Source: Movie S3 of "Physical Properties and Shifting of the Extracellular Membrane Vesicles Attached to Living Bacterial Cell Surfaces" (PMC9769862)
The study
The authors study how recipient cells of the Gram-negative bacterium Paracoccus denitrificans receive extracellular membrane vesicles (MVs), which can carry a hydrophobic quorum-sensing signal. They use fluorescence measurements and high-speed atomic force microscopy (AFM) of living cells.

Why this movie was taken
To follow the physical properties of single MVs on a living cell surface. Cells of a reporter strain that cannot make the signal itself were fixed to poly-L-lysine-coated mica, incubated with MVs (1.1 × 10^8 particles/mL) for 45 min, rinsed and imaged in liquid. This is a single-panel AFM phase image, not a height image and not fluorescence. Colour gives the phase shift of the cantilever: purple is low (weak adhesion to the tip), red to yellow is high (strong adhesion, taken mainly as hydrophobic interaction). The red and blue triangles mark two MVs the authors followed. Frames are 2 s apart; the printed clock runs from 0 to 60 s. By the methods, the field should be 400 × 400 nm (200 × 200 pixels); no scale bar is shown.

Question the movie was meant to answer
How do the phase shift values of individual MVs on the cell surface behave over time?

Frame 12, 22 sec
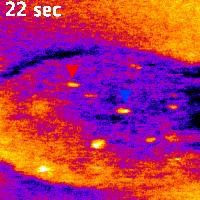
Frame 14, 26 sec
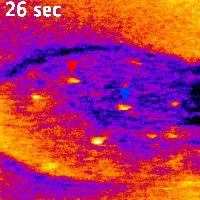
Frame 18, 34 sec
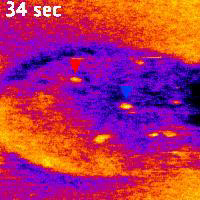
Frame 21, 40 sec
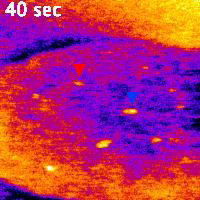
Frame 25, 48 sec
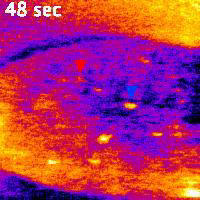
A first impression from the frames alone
One docked MV loses adhesion in a stuttering decline while its neighbours do not. Seen: the red-marked MV weakens mildly at 20 s and falls to a remnant at 30 s. It recovers by 34 s, falls again, recovers less at 46 s, nearly vanishes at 48 s and is a trace at 60 s. The blue-marked MV and the unmarked patch stay strong. Known: once a fusion pore dilates, lipid mixing is usually expected to be one-way. Inference: a halting decline with ever weaker recoveries could be stalled hemifusion, slow lipid exchange with the lipopolysaccharide-rich outer leaflet, or a rocking vesicle that is progressively masked. Partial recovery makes a single fusion event a poor description.

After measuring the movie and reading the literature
Fading vesicle's stutter not separable from scatter
One vesicle stuck to a living bacterium loses its stickiness over about half a minute, as its authors reported, while its brief recoveries on the way down cannot be told apart from the frame-to-frame wobble of equally faint neighbouring spots.

The question was whether a membrane vesicle on a living Paracoccus cell loses adhesion in a halting, partly reversible way, as stalled fusion might, or in one event. The evidence is one declining vesicle in one event. Height in every frame and lipid-mixing data, which a mechanism would need, are not available.

The loss is real and selective. Red's contrast falls from 114 (0-18 s) to 40 (42-60 s), while blue stays near 150 and the patch does not fall. Red-blue spacing hardly changes. The dips and recoveries are in the pixels: 42 at 30 s, 82 at 34 s, 34 at 44 s, 68 at 46 s, 27 at 60 s. Movie S4, the same record one frame later on its clock, follows them (r = 0.95).

Whether the recoveries mean anything depends on the measure. The result against my reading comes first. With the brightest pixel, as the authors measured, red's largest rise is 78 against 37 for blue and 29 for the patch, and noise from those two never produced it in 3,000 simulations each. Red was also quieter before the decline, and if scatter scales with signal the rebounds are rare. But blue and patch are clipped at the top of the palette in nearly every frame, which hides their scatter. Three dimmer, mostly unclipped spots scatter enough to give such a rise in 37-72% of simulations, though poorer tracking may add to their scatter. By core mean, blue, patch and a third spot all have a larger greatest rise than red; by luma two of three do. In the authors' own 3D plot the Stable vesicle swings about 0.52 degrees and the Decreasing one 0.48. Step, ramp, sigmoid, exponential and two-step models cannot be separated in 31 frames.

So 'partial recovery makes a single event a poor description' is not supported, though flicker in this one vesicle is not excluded. A brief tilt is not excluded either: Fig 4D shows height kept, but its panels match S3 8, 18, 28, 38 and 48 s by eye and miss the dip and both recoveries.

The paper reports the decline (9 of 76 particles, once each, irreversible) and explains it by fusion and diffusion. Fig 4F plots uneven declines without comment; slopes are fitted over 30 s. Hemifusion of synthetic liposomes with E. coli is published.

Conclusion: a published decline, most likely with ordinary phase-imaging scatter. Raw height and phase for all nine Decreasing vesicles would settle it.

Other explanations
1. Stalled hemifusion or reversible exchange: needs rebounds beyond the scatter of unclipped, equally bright, well-tracked spots in several events, plus lipid-mixing data. The first is ambiguous in one event; the second cannot be run here. Two-step and exponential fits tie. About 0.08.
2. Rocking, tilting or briefly masked MV: needs height in every frame, which is not published. Fig 4D shows height kept at five times, but by eye its panels match S3 8, 18, 28, 38 and 48 s, so they miss the 30 s dip and the 34 and 46 s recoveries. Not excluded. About 0.15.
3. Drift, display scaling or background: red-blue spacing near (-53,-27) pixels; frame means 98-98.5; residuals unrelated to signed drift (-0.06, -0.04), weakly related to drift size (0.27). Cannot explain the decline; a small part in the scatter is possible. About 0.04 as main cause.
4. Tip wear or force change: should lower all spots; blue and patch do not fall. About 0.03.

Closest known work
Nearest: PMC9769862 (source, opened): same event and selective irreversible decline; Fig 4F already plots uneven declines. Left over: only the statement that rebounds exist in single frames of this one MV, not established beyond scatter. PMC10755748 (opened at passages): single cationic liposomes on E. coli attach, hemifuse or fully fuse, and longer lipopolysaccharide lowers full fusion; same partial-fusion idea, but synthetic liposomes and fluorescence, and no recoveries in the passages read. PMC10037094 (opened at passages): minireview by related authors on AFM phase imaging of MV heterogeneity; no fusion time course in the passages read. PMC5352705 (search abstract only): hemifusion in synaptic vesicles.

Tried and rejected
Drift as cause of the dips: no relation to signed field shifts. Colour-decoding artefact: rebounds recur in luma and S4. Earlier brightest-pixel run was mistracked at 56 s; repeated at fixed offset from blue, and the large 34 s value stays (153 between 91 and 92). The core trace at 56 s uses the off-position site; no claim rests on it. 'Top' and 'bottomleft' spots were poorly tracked and not used as controls. Blank sites give peak-picked contrast of 7-20 with excursions to 64, so late red values near 30-40 are near background. Needed but not possible here: height in every frame, raw unclipped phase, the other eight Decreasing MVs, lipid-mixing dyes.

